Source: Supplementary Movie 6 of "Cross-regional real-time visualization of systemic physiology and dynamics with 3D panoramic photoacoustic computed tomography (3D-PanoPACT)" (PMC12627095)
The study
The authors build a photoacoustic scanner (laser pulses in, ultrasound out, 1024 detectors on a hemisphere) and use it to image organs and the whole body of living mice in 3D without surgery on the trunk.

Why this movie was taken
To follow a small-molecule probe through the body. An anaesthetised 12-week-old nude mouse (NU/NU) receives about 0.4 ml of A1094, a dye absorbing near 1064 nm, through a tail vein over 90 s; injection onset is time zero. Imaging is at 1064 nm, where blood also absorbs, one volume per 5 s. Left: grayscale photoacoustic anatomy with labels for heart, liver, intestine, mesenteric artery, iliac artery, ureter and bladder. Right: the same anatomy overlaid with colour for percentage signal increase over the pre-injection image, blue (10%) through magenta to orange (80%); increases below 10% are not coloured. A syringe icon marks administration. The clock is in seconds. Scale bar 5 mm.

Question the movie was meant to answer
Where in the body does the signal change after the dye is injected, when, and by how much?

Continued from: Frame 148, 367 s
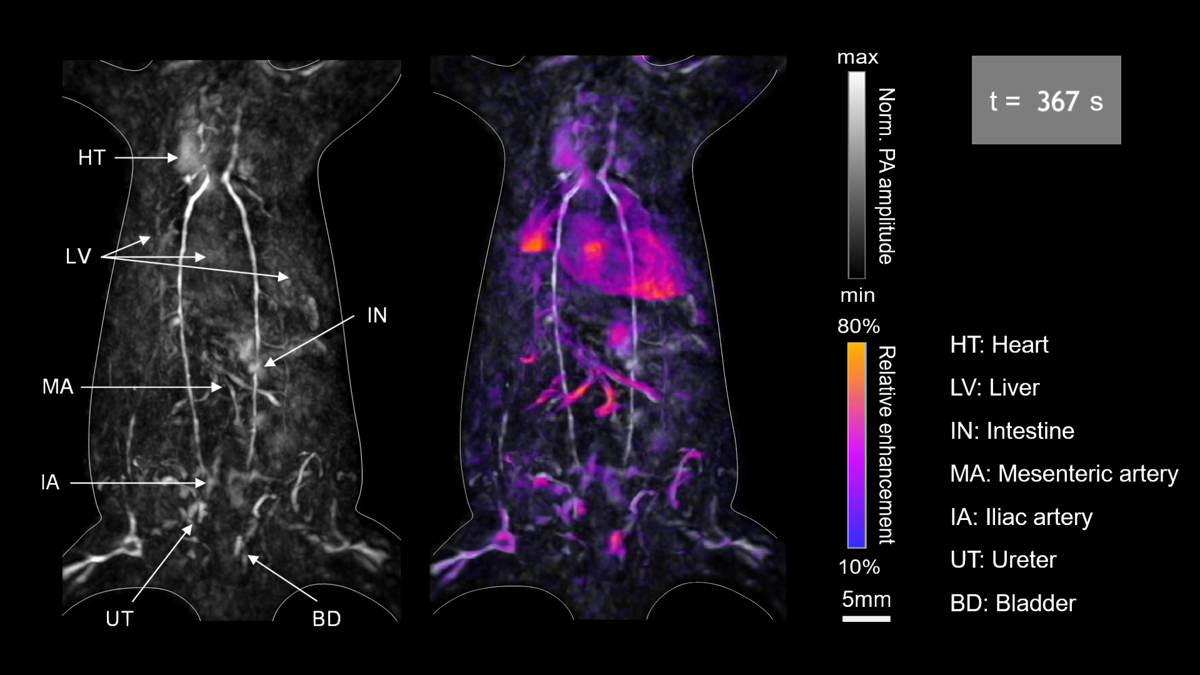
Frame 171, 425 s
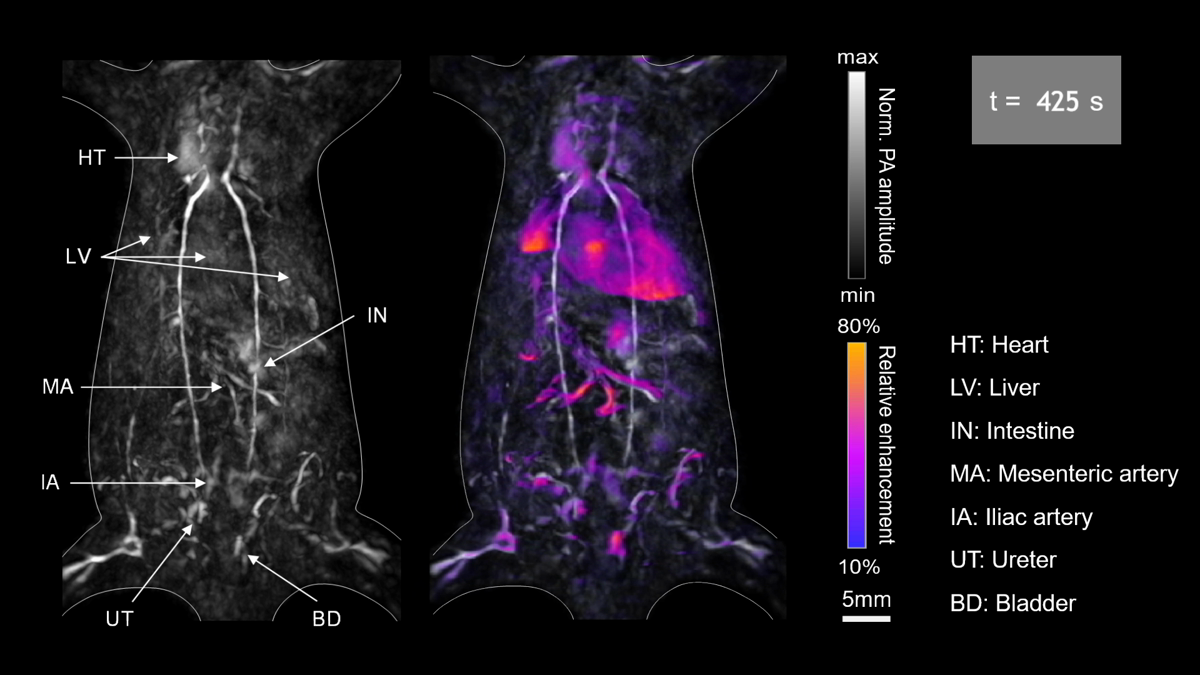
The mouse changes little over nearly a minute, and its distribution of A1094 is now close to steady. The liver keeps its extent and its strongest lateral regions, each within about one percentage point of its 367 s level, and the heart holds at 33–36%. Liver uptake is therefore probably nearly balanced by return to blood and perhaps secretion into bile, so the slow gain I described at 367 s has not clearly continued. A minute is short, however: in other mice liver A1094 kept rising until 30–60 min (PMC13683954), so a slow net uptake may be hidden here.

The midline spot in the liver also holds, giving no sign of a filling gallbladder. The intestinal patch varies only within its recent range, so bile-borne dye remains unsupported. The bladder patch is at most slightly larger, which neither shows nor excludes continuing urine delivery.

The mesentery is where change is clearest. The bare edge along the outer part of one main branch widens, exposing baseline-level vessel, and a thin extension appears beside it, while the neighbouring branches and the small crescent persist. The enhanced vessel has probably moved off its position in the baseline image as the gut shifts.

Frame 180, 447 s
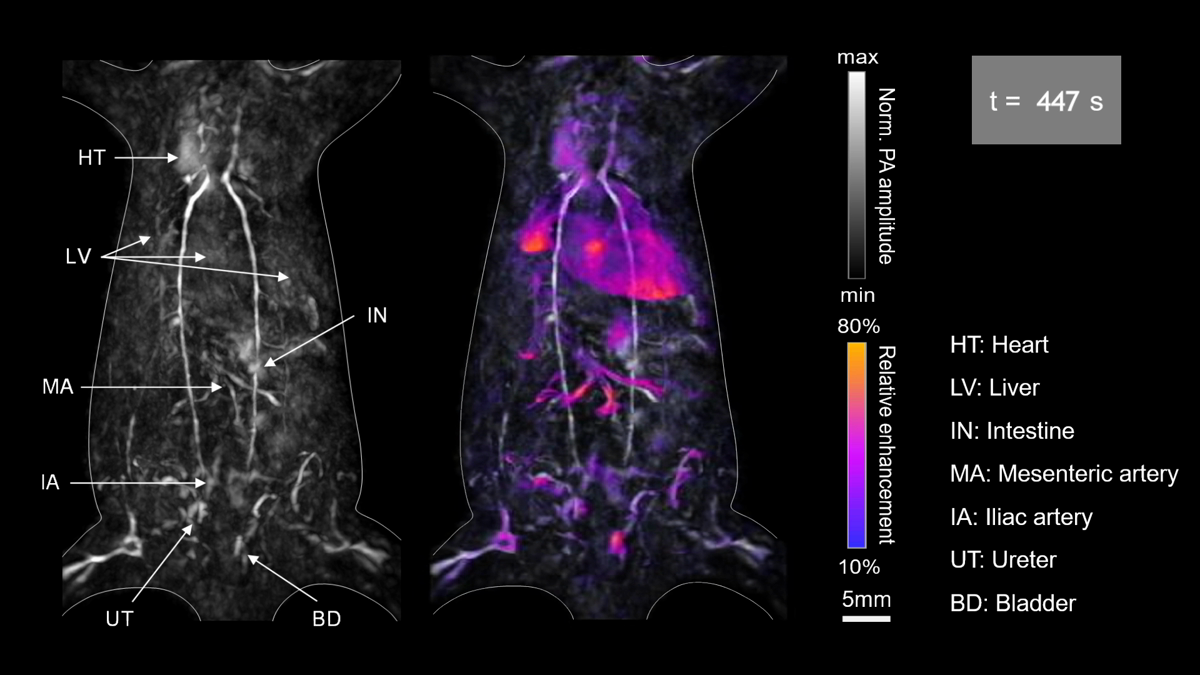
The mouse stays close to a steady distribution of A1094 over these 22 s. The liver keeps its extent, its lateral hot regions and its midline spot, all within about one percentage point, while the heart stays near 33%. This supports near-balance between uptake and return or secretion, though so short an interval could hide a slow net flux.

The mesentery also holds its new arrangement. The outer part of one main branch still shows baseline-level vessel along one edge, with the enhanced band lying beside it, while neighbouring segments stay strong; the small lateral crescent thins a little. Dye leaving the blood should weaken all these vessels together, so the gut has probably displaced its mesenteric vessels relative to the baseline image, although a local change in vessel calibre or flow is possible.

The intestinal patch's lower tip fluctuates without a lasting gain, and the bladder patch holds or strengthens very slightly, which fits urine still arriving but is too small a change to establish it.

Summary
The heart delivers A1094 through the blood to every organ, and the liver and kidneys can then remove it. Vessels, heart and an intestinal patch were already raised at 0 s. Mesenteric and hind-limb vessels strengthened over the first 15–20 s, and the liver began to rise. The liver overtook the heart first in its midline spot and one lateral region, by about 40 s, and kept gaining after infusion ended at 90 s, ever more slowly, with little change after about 370 s. Liver signal limited to blood should rise by roughly the same percentage as heart blood, so the excess suggests dye in the perivascular space or hepatocytes. Other A1094 work describes movement from vessels into the tissue around the sinusoids, with liver signal peaking at 30–60 min (PMC13683954), although a two-dimensional study found a liver peak near 38 s (PMC11528052). The heart stayed level throughout, so extraction was probably modest and partly reversible. A bladder patch rose from about 105–110 s and went on strengthening, probably marking urinary excretion. Mesenteric segments were strongest between about 67 and 220 s, then one branch weakened far more than its neighbours, probably with gut movement. Delivery of dye to the gut in bile was not established.

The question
The movie answers where, when and by how much partly. The heart is at about 33% at 0 s and stays at 31–36%. The central liver goes from 6% at 0 s to 30% by 82 s, 38% by 200 s and about 43% from 367 s; the strongest lateral region goes from 14% to 42%, 54% and 58%, with its hottest parts near 70%. The hottest mesenteric segments reach about 70% by 82 s; the mesenteric area above 60% falls to less than half its peak by 447 s. The bladder patch averages 15% at 90 s, 26% at 140 s, 37% at 200 s and 46% at the end. These averages are read from the colour scale. Enhancement at time zero leaves the true arrival time unclear, the flat heart signal does not follow the 90 s infusion, and one wavelength cannot separate dye from blood changes or movement.

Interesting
The outer hind-limb vessels peak near 20 s at about 40% and fall to about 27% by 200 s, while vessels nearer the groin and the heart keep their signal. The body-wall trunks fade modestly near the heart, and one rises lower down before fading late. Peripheral vessels might be constricting or changing oxygenation under anaesthesia and the fluid load. Confidence is low, since part of their time-zero signal may not be dye. Saline-injected controls and multi-wavelength imaging would test this.

Liver enhancement is uneven, strongest laterally, at the lower margin and in a midline spot. The midline spot led the rest of the liver within 40 s, so a gallbladder filling with bile is unlikely; regional perfusion, a large vessel or tissue thickness fits better. Confidence is moderate that the pattern is real, low on its cause. Imaging over hours, bile sampling and fluorescence or absorption measurements in liver sections would test it.

Mesenteric segments exceed the heart in percentage rise and fade separately, and the tip of the intestinal patch drops abruptly near 230 s. Dye concentration alone cannot explain this. Gut movement is likely, with vasodilation possible. Confidence is moderate for a local cause. Motion-corrected imaging with an antimotility drug, alongside Doppler flow, would separate these.

